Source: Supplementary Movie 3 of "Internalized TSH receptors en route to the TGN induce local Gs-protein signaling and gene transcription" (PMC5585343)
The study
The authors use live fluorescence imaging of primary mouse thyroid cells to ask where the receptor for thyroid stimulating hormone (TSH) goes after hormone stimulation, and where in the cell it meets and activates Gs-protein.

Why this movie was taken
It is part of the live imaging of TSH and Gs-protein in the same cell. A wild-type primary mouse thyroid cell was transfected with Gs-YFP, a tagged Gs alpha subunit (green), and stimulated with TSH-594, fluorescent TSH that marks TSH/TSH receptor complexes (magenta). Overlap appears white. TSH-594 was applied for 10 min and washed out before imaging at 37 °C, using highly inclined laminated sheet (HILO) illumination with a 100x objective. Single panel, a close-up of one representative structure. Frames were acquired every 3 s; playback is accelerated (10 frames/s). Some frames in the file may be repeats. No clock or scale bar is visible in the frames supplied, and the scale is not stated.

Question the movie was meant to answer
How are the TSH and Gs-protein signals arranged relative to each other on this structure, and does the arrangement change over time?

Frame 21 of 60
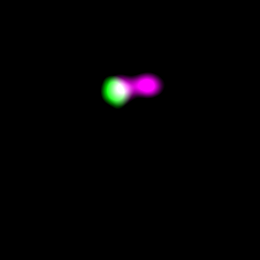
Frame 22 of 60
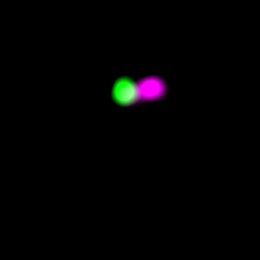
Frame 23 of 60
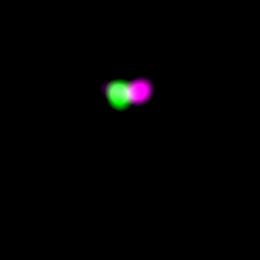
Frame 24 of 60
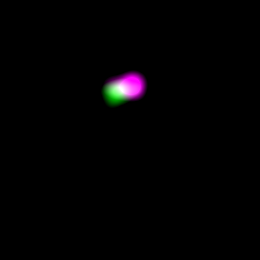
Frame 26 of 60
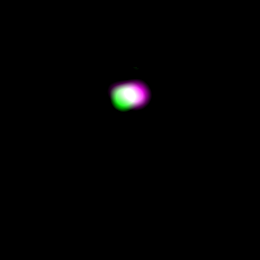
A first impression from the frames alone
A small TSH lobe appears to stay docked on the Gs domain when the main TSH body is pulled away. Seen: in the stretched frames (21, 46, 56) TSH remains over the Gs domain while the main TSH body stands off across a thinner TSH bridge. In frame 56 the main body is far from Gs, but the small lobe is still on Gs and shows beyond one Gs flank; in 57 the body is back and a weaker TSH shoulder remains over Gs. In 31-33 the lobe follows Gs around the main body. Known: active receptor can bind Gs directly, and endosomal carriers form necks and tubules before fission. Inference: receptors in this lobe may be held by Gs binding, a membrane contact or a neck coat, making it a receptor-Gs subdomain distinct from bulk cargo. Blur and a second, separate carrier are not excluded.

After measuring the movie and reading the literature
Hormone signal stays on the Gs-protein bulb
On one moving two-bulbed structure, some TSH usually lies over the Gs-protein end while more TSH sits apart. The paper already shows this layout, and the movie cannot show that Gs is what holds the hormone receptor there.

What this movie cannot settle comes first. Whether Gs holds the receptor in place needs a perturbation or a receptor that does not couple to Gs, and neither is here. Whether one membrane joins the two bulbs was tested and not supported: two blurred spots alone account for the TSH between them, with only 2 of 28 unclipped midpoints brighter by more than 15.

What is seen, in one structure, is a hormone signal often split into two bulbs with Gs usually on just one. Of 44 frames where the bulbs are resolved, one lies within 8 pixels of the Gs centre in 35, and the other never does. Chance placement by rotation gives 10-21. A stricter comparison, placing Gs at random along the axis, is only just beaten. TSH over Gs does not rise with Gs brightness, so bleed-through is unlikely.

The first reader's window was fair about size: the Gs-side bulb is the dimmer one in 23 of 28 resolved frames there. Over the whole movie it is the brighter in 16 of 44, including frame 56. Docking is weaker than stated. The 8-pixel rule fails in 9 of 44 frames. In frame 9 the Gs core has median TSH of zero. With bulbs linked without using Gs, Gs changes bulb in 5 of 37 steps, though mislinking is possible. Its motion does not clearly match the near bulb over the whole movie, and does so weakly in frames 21-60. The near bulb seems to vanish in frames 26-30, but these are mostly too compact to tell fading from merging. Clipping and image processing limit all brightness readings.

The layout is the paper's own. Fig 2e is captioned as Gs on one side and TSH on both, and resembles frame 7 by eye. Fig 2g puts retromer on the Gs-positive bulb, and about 96% of structures with TSH and Gs are retromer positive. Receptor cargo reaching a retromer-coated domain is my preferred reading, at about 60%. Separate carriers touching, fusing and splitting, which the text also describes with this movie, stand at about 35%. In peer review the authors suggest retromer confines Gs and admits receptors.

No other movie carries this pair of labels; Movie 4 is mixed. The nearest other paper opened, PMC12132277, reports Gs with receptors on endosomes in other cells. Nothing biologically new remains.

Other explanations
1. Separate TSH and TSH/Gs carriers touching, fusing and splitting: about 35%. For: the bridge is explained by two blurred spots; Gs changes lobe in 5 of 37 steps; far TSH jumps between frames 16 and 17; the paper cites this movie for fusion/splitting. Against: the two lobes stay close for 60 frames.
2. Receptors held by Gs binding (the reader's idea): about 2%. It needs a perturbation or non-coupling receptor; not available. For: weak motion match in frames 21-60 only; Nb37 recruitment to TSH structures. Against: no clear match over the whole movie; frame 9; the authors suspect retromer confines Gs while admitting receptors.
3. Bleed-through or channel shift: about 2%. Against: no link with Gs brightness, bright Gs with no TSH in frame 9, same layout with TSH-647; 1 ms switching, 50-100 ms exposure.
4. Blur of the main body onto Gs: explains some overlap in compact frames such as 24-30, not frames 21, 46 and 56, where a second lobe is resolved.

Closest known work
PMC5585343 (opened; source): same movie and layout, with retromer identity. Left as new: only frame counts and the caveats on docking and bridge, no new biology.
PMC12132277 (opened at passages; preprint): nearest other paper opened. Same: Gs partly colocalizes with internalized receptor on endosomes; Gs redistribution to endosomes does not need receptor there. Differs: other receptors and cells; no two-lobed layout found in the passages read.
Abstracts only, not opened: PMC2718703 (internalized TSH receptor, sustained cAMP); PMC3924264 and PMC5732320 (spatially restricted GPCR signalling); PMC2714578 (retromer carriers to TGN).

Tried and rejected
Displacement correlation with lobes labelled by distance to Gs (0.74 v 0.28): circular, replaced by Gs-blind linking. Lobe fading in frames 26-30 as real loss: withdrawn, since only frame 29 of these is resolved. TSH bridge as evidence of one membrane: rejected, 2 of 28 midpoints exceed two blurred spots. Lobe brightness as receptor amount: rejected for clipping and correction. Bleed-through: no link found. Threshold check: within 8 px in 44 of 55, 35 of 44, 21 of 28 and 10 of 15 frames at separations >=16, 20, 24, 28 px, far lobe 0 throughout. Crop of frames 29-30 was empty because the structure lay outside it.

